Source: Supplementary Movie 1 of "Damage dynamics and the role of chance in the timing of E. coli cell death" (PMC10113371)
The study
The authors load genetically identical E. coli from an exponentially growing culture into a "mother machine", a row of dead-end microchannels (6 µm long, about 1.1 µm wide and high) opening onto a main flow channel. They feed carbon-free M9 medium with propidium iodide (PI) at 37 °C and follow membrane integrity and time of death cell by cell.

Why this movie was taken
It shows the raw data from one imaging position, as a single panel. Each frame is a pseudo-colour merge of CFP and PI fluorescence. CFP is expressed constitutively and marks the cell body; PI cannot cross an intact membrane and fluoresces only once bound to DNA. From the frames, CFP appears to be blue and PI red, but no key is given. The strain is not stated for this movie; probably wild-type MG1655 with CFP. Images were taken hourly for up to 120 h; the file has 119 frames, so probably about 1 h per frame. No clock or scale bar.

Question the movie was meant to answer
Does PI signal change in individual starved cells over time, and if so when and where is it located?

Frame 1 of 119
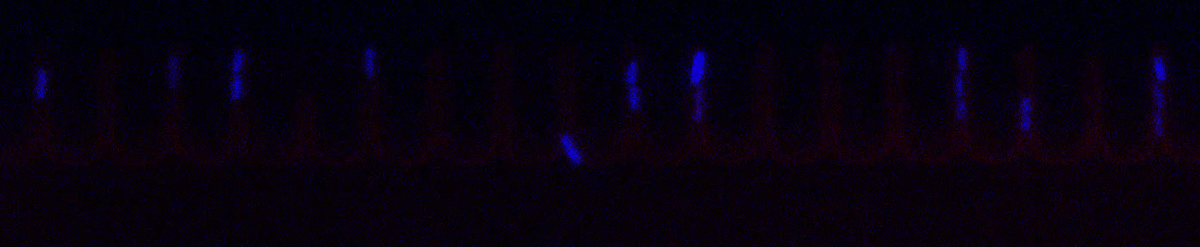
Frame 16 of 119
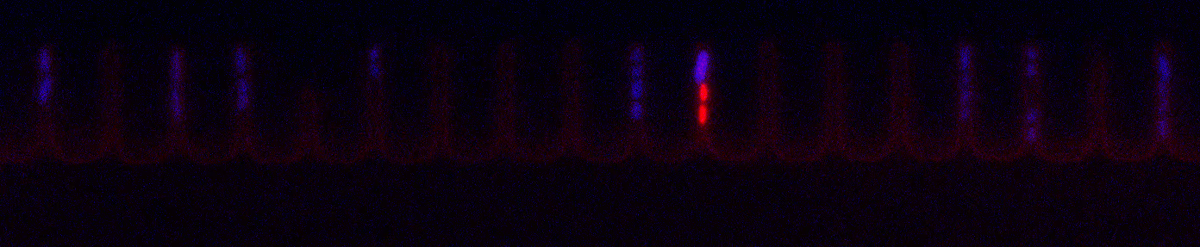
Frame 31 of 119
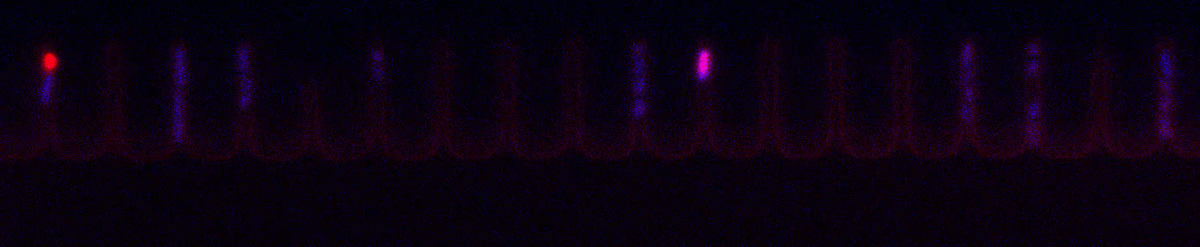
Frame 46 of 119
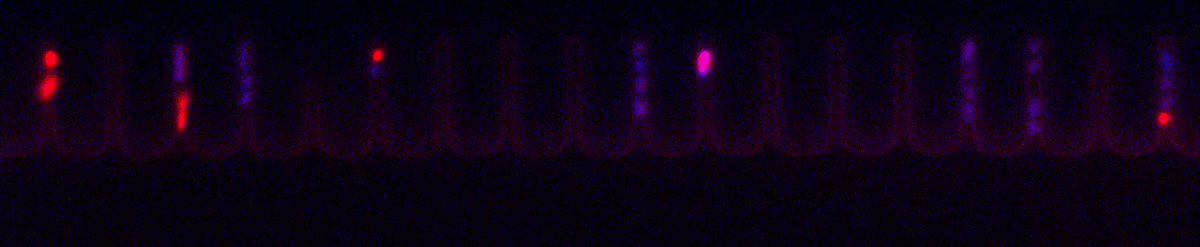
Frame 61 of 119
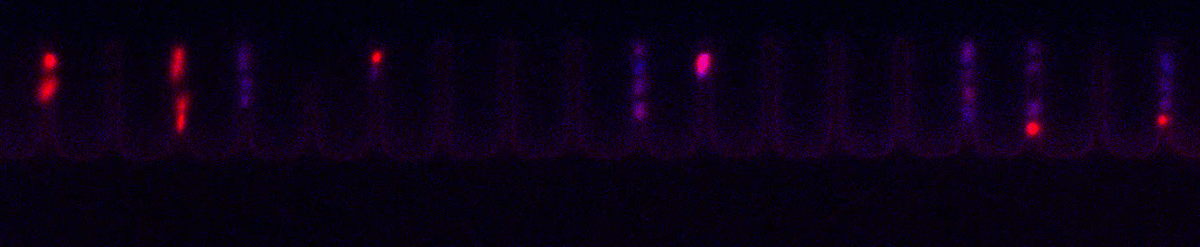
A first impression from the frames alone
The dimmest starved cell keeps growing and seems to gain CFP, then ruptures early. Seen: at frame 1 this file is a single short cell with about the weakest CFP in the row. By frames 24-31 its descendants fill much of the channel, and their CFP is as bright as or brighter than in files that began much brighter. The mouth-side cell elongates until about frame 30, then ruptures between 35 and 36, leaving a long, thin PI-stained body instead of a compact spot. Inference: length times brightness suggests a net gain of CFP without supplied carbon, so this cell probably had unusual reserves, a trace carbon source or a delayed shutdown of growth. Growing on may have spent resources needed to maintain the envelope. Other files mostly divide with little growth. This is one file, and poor focus at frame 1 could have hidden CFP.

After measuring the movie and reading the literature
One starved bacterium keeps growing, then bursts early
In carbon-free flow, one dim bacterium of nine groups in view gave two cells that together more than doubled in length and more than tripled in fluorescent protein in about 25-30 hours while most neighbours grew far less; one daughter burst at 35-36 hours, but whether growth caused that is untested.

What cannot be tested comes first. There is one movie, in display values, with no translation inhibitor, no medium control and no second position. The cause of the growth and its link to death are therefore inferred or unsupported.

What is seen is solid. In 1 of 9 files, channel 3, the dimmest cell divides at about frame 6 and both daughters keep growing. Summed length goes from 39 to 83 px by frames 24-27, and integrated CFP rises 3.5-fold. Against five other files in the same frames, its CFP climbs from 0.29 to about 1.2, so frame-to-frame focus and fading cannot explain it. At frame 1 its transverse width matched its neighbours', so it was dim, not blurred. PI does not leak into blue, and an equally dim file declines.

The contrast with neighbours is strong but not absolute. From frames 10-13 to 28-33 channel 3 gains 45% in length and 2.1-fold in CFP. Six other intact files gain 0-21% in length and 0.89-1.24-fold in CFP. Channel 1 shows a weaker version early on. Mouth-end cells in channels 15, 16 and 18 leave the files, so growth there may be undercounted.

The mouth-side daughter dies abruptly: between frames 35 and 36 its CFP vanishes and PI jumps, meaning lysis. Its sister loses CFP at about frame 60. The long PI body is not peculiar to growers; the channel 11 mouth cell left one as long.

I favour late, incomplete growth arrest fed by traces. The authors warn that leached compounds can feed the few cells in such a device, and succinate-grown E. coli shut down at different times. Reserves, reporter up-regulation or a variant cell remain possible.

The claim that growing on cost the cell its envelope is not supported. Growth did not predict death time across eight files, and the sign reverses for median death without channels 1 and 3. Abrupt CFP loss took 4 of 4 cells in those two files against 6 of 23 others, or 5 of 23 if a departing cell is removed, but this is two lineages picked after looking. Non-growers in channels 6 and 18 lysed just as early.

None of the paper's five figures plots growth after the shift, and the text calls the cells non-growing. The nearest study says all E. coli stop at once on losing carbon; what is left as new is one lineage that did not, under different prior carbon. Growth on traces in nominal starvation is known. The authors' segmented contours from all positions could settle both questions.

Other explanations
1. Internal reserves alone (about 15%). For: needs no medium carbon. Against: 2.1x length and 3.5x CFP from one short dim cell is a lot to fund; reserves not measured.
2. CFP promoter up-regulation or reporter recovery with little biomass gain (about 15% as main cause). For: CFP per length up 1.68x; some promoters transiently increase production in arrested cells. Against: length more than doubles as well, and 7 of 8 other files lose CFP per length.
3. Genetic variant or contaminant with different carbon use (about 8%). For: CFP unusually low at frame 1. Against: it carries CFP and looks like its neighbours; cannot be excluded.
4. Focus, tilt, display scaling or bleed-through (about 4%). Against: normal width at frame 1, dim channel 6 falls, no PI leak. Display values, not raw data, so exact fold changes are uncertain.
5. Swelling or stretching (under 3%). Against: total CFP rises and width does not.
6. For early death: envelope failure unrelated to growth. For: non-growers in channels 6 and 18 lyse at frames 39 and 36. Favoured over a growth cost.

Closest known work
NEAREST: PMC13639054 (opened): single E. coli switched from glucose to M9 without carbon in microfluidics; reports that all cells stop growing within minutes. Same design; channel 3 does not fit that statement, but prior carbon, strain and device differ. Left as new: one succinate-grown lineage elongating and gaining CFP for about 30 h, then lysing.
PMC4822139 (opened): in succinate batch culture some cells shut down metabolism later than others. Same heterogeneity and prior carbon source; differs: gradual exhaustion, flow cytometry, no growth or death followed in starvation.
PMC6385201 (opened): deep-starved B. subtilis grow with doubling about 4 days, probably on lysed cells. Differs: species, months, survival.
PMC6217170 (opened): starved E. coli turn minimal glucose pulses into length and GFP; cells ceased elongation after removal. Differs: carbon supplied.
PMC7273699 (opened): slower prior growth gives slower death; population level, before starvation.
The authors' earlier paper (ref. 4, cited for the plasticiser pitfall) was not found and not read; it may already describe such growth.

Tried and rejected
- Defocus at frame 1, PI bleed, display scaling: rejected.
- Outer-extent length: corrupted by a speck at frame 4; replaced by summed run length.
- Exponential growth: linear fits slightly better (rmse 3.36 against 4.62 px) but slope is not constant; no growth law claimed.
- 'Neighbours are flat after frame 10' (my first wording, 15% or less): narrowed. Channel 18 reaches +21%, and mouth-end losses hide some growth.
- Channel 16's 1.75x from frame 1: inflated by a rearrangement between frames 1 and 2; 1.58x from frames 4-8.
- Dimmest: true for CFP; not the shortest (channel 6).
- Elongated PI body as unique to growers: rejected; channel 11 mouth cell equals it.
- Growth predicts death time: not supported.
- Abrupt CFP loss special to growers: post hoc, 4 of 4 against 6 of 23 (or 5 of 23), two lineages.

